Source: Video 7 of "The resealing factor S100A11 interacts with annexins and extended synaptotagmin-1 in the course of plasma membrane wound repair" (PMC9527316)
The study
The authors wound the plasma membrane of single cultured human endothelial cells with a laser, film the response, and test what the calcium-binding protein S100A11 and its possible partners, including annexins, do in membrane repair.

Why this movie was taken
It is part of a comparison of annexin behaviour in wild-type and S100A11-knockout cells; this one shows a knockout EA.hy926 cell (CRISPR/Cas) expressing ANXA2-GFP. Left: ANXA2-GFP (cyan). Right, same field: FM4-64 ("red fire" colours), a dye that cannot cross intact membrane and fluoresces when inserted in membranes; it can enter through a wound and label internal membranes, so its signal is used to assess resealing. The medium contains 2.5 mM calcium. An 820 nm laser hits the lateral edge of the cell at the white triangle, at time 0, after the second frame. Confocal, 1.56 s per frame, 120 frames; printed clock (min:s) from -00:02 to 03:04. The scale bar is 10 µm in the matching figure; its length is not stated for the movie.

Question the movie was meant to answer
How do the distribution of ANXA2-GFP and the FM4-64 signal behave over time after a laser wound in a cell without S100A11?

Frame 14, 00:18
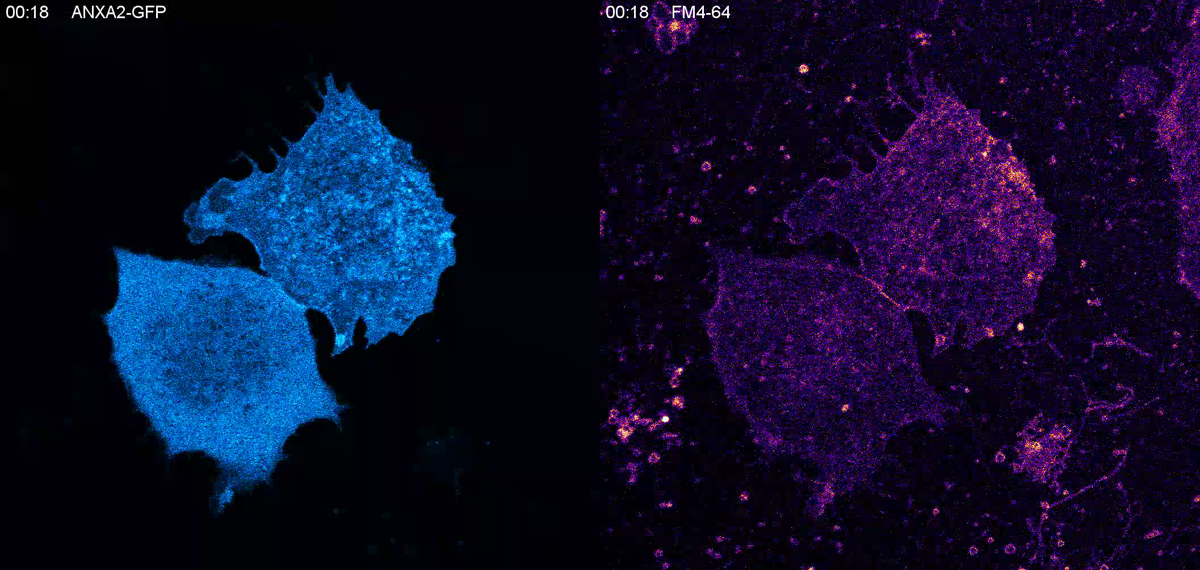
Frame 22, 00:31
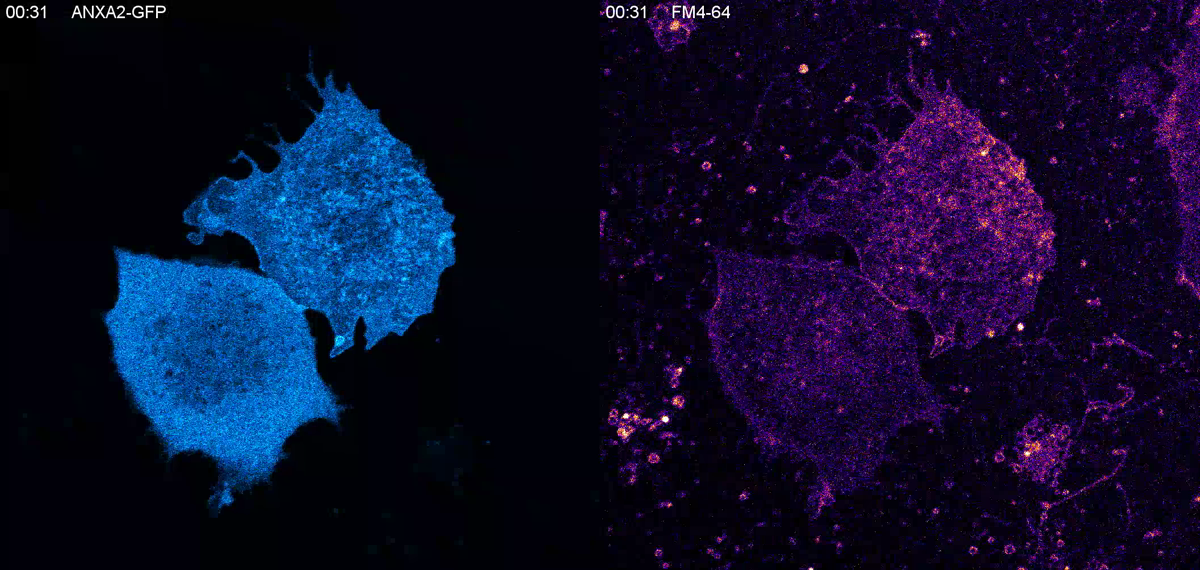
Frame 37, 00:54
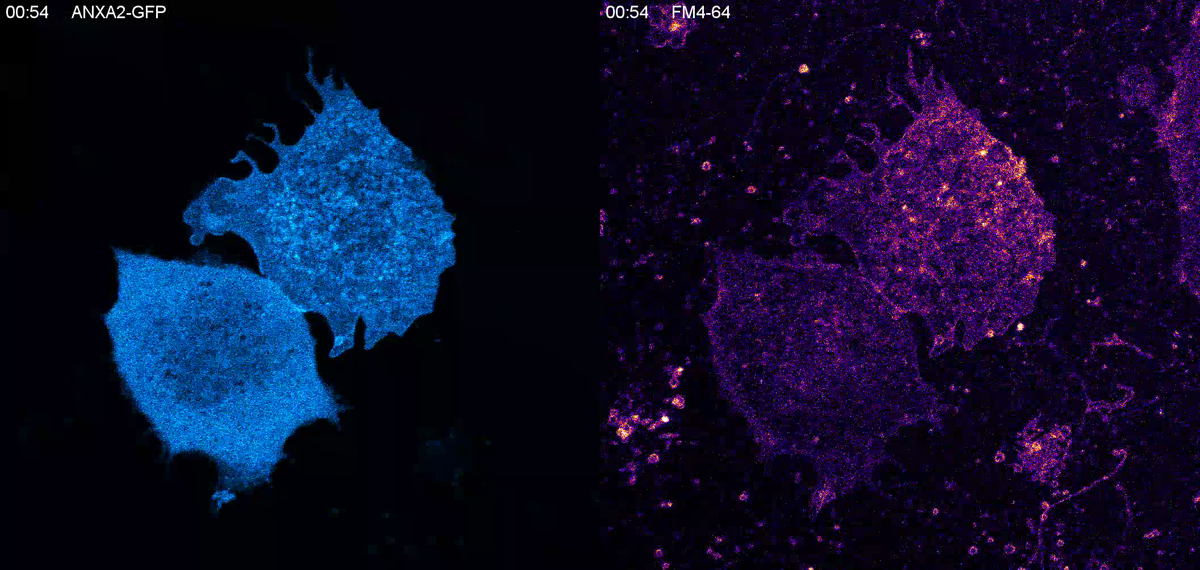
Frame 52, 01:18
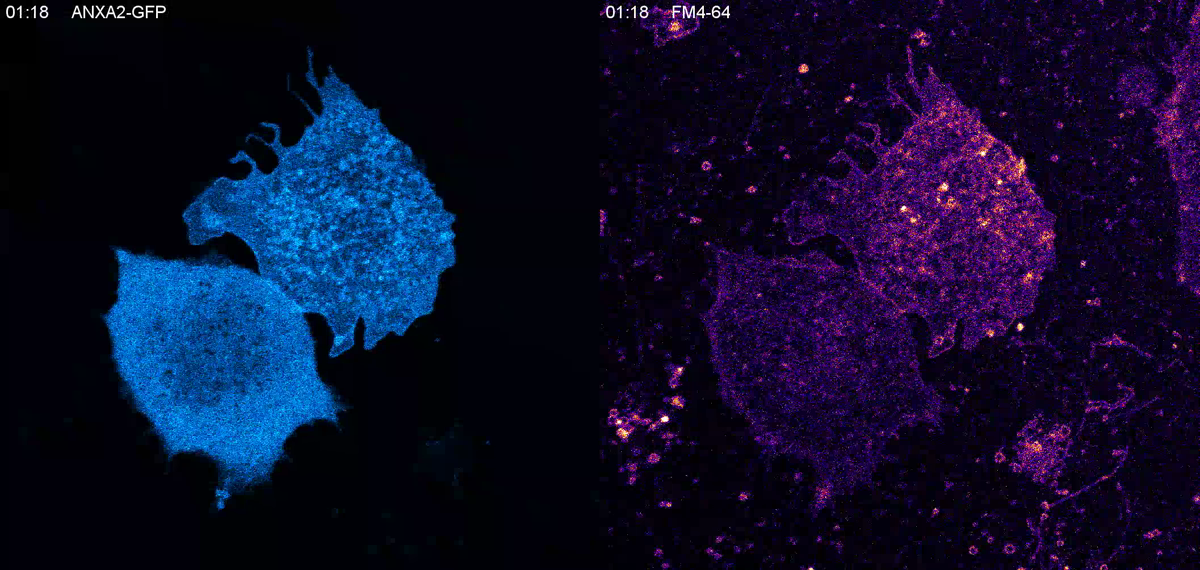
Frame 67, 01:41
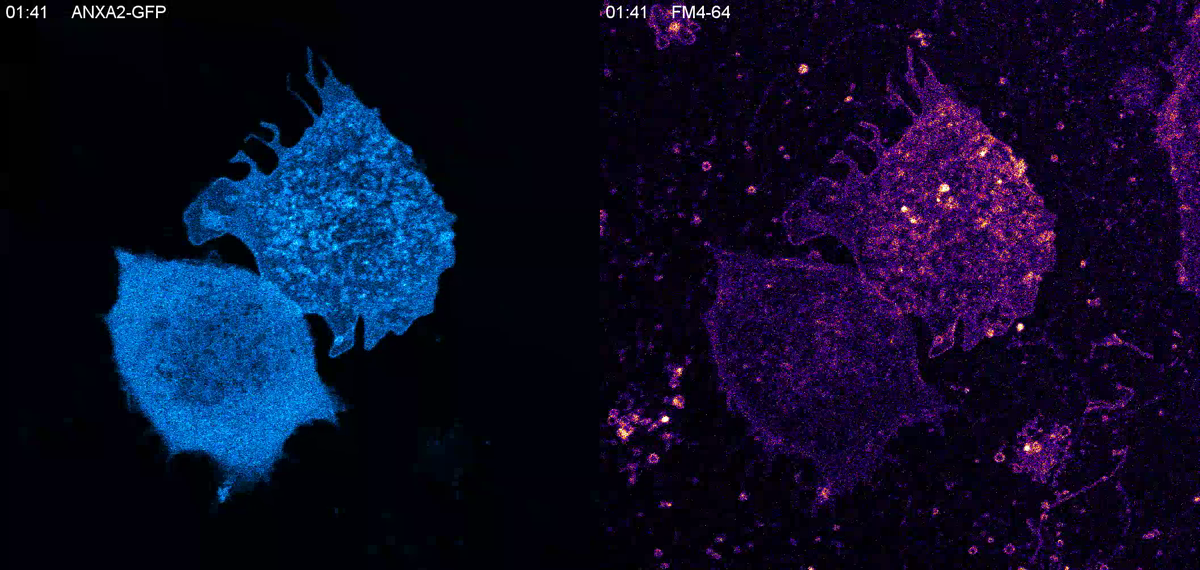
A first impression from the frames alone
Dye-rich membrane accumulates at the wound while ANXA2 is depleted there. Seen: FM4-64 builds a dense, lasting patch on the cut edge by about 00:31, yet local ANXA2-GFP falls from above the cell average to slightly below it and never forms a lasting cap. Established: calcium and acidic phospholipids at a wound normally recruit annexins. Inference: membrane delivery or folding at the wound may be separable from annexin retention. S100A11 may be needed to hold or cross-link ANXA2 there, the piled membrane may lack PS or PI(4,5)P2, ANXA2 may have been lost through the hole, or cell-wide calcium may let the rest of the membrane capture a limited pool.

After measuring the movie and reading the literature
Wound dye patch without annexin is ordinary
A dye-bright patch does form at the laser wound without a lasting ANXA2 cap, but ANXA2 is lost about equally all over this one cell, and a normal cell shown in the same paper has an even more ANXA2-poor patch, so the pattern does not reveal what losing S100A11 does.

What cannot be tested comes first: there is no wild-type ANXA2 movie, no calcium or lipid sensor, no z-stack and no electron microscopy. What the patch is made of, and why ANXA2 falls, remain inference.

In this one knockout cell the edge retracted after the laser hit and a patch bright in FM4-64 appeared there. It lasts: the wound rim reads 83 in the first post-wound frame and 102 at the end, against 47 and 60 in control rim. It began at once, not at 31 s, over a spot already somewhat bright. As a fold change it is only just unusual (1.63 against a 95% limit of 1.58 in the rim).

The ANXA2 half is mostly a cell-wide event. ANXA2-GFP just inside the wound first rose (early/pre 1.15 against 0.82 elsewhere), then settled at 0.66 of its starting value, exactly as at 120 discs elsewhere in the cell (0.66). Within the dye patch it stayed at 0.91-1.08 of the surrounding ring. The unwounded neighbour hardly changed over the first half minute. So there is no lasting cap, but 'depleted there' holds only for a narrow outermost strip.

A dye patch occurs in 5 of 5 other movies opened. In 3 of 3 with a tag it is poorer in tag than its surroundings, though this lasts beyond the pre-wound state in only 2; the ANXA1 cell was tag-poor there beforehand (0.47) and ends at 0.51. None of these three carries ANXA2. The most direct control is the single wild-type ANXA2 cell in Figure 4D, where a larger dye mass looks almost free of ANXA2; wild-type cells show no dye rise in Figure 4F. This is by eye and one cell, but it is the first reader's own refutation condition.

The simplest reading is retracted, folded membrane at a thin edge: much dye, little cytosol. Tying the patch to S100A11, missing lipids or lost cross-linking is not supported. That membrane build-up and annexin retention can separate is fair but ordinary: myotubes keep much ANXA2 beneath the cap, and Dictyostelium keeps an FM dot at its wound.

Knockout does change ANXA2 recruitment around the wound; that is the paper's reported result, plotted in Figure 4E with this same cell shown in 4D. What is left is the early rise, absent from the averaged curve. It rests on one cell and partly saturated display values, so it is a small lead.

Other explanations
(1) S100A11 holds ANXA2 on the wound membrane. For: Fig. 4E, wound-region ANXA2 about 1.2 at 12 s in wild type, about 0.5 at 30 s in knockout. Against, as a reading of this patch: late loss at the wound equals loss elsewhere (0.66 and 0.66) and the wild-type patch looks ANXA2-poor. About 10%; the regional recruitment difference itself is the paper's result and is not disputed. (2) Patch lacks PS or PI(4,5)P2: untested; ANXA1 does briefly enter the patch zone in Video 6 (0.79). About 5-10%. (3) Laser bleaching of GFP: could darken the small outer strip; cannot explain the early rise or cell-wide fall. About 10%, minor. (4) ANXA2 leak through the hole or movement out of the plane: fits cell mean 342 to 252 with a steady neighbour; about 60% as contributor to the fall, not exclusive of the main explanation. (5) Dye entering at the hole simply stains what is there: contributes; a dye patch does not prove membrane delivery. (6) ANXA2 cap out of plane: cannot be tested.

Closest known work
Nearest: PMC9527316 (source, opened in passages): same cell, same fall, wild-type comparison; left over is only a patch-level ratio and a brief early rise. PMC8877144 (opened in part): laser-wounded human myotubes; ANXA1 leaves after resealing, much ANXA2 stays beneath the wound, ANXA6 fills a cap of disorganised membrane material. Same: wound material and annexin position can separate. Differs: muscle, and part of ANXA2 does enter the cap. PMC7226253 (opened in part): FM1-43 dot persists at the Dictyostelium laser wound after dye has spread; annexin not essential. Differs: organism, no ANXA2 or S100A11. PMC11387490 (opened in part): SEPT7 loss prevents ANXA2 recruitment, ANXA2 loss leaves repair domains; different wounds. PMC6802926: abstract only.

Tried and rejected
First multi-movie script gave no output and left an incomplete Video 9 file; Video 9 redone from selected frames, without frame-by-frame coverage. Fixed disc at the wound: GFP 325 to 159 in one frame, but part of it lies beyond the retracted edge; not used as depletion. Paper-style 10 um ROI rose to 1.07, then 0.76 (frame 22) and 0.70 (frame 120), unlike the mean of about 0.5 in Fig. 4E; display values are nonlinear, so no claim is made on that gap. Drift rejected. Scan bleaching rejected for the first 30 s by the neighbour. My earlier '3 of 3 depleted' wording was too strong: Video 6 ends at its pre-wound ratio.

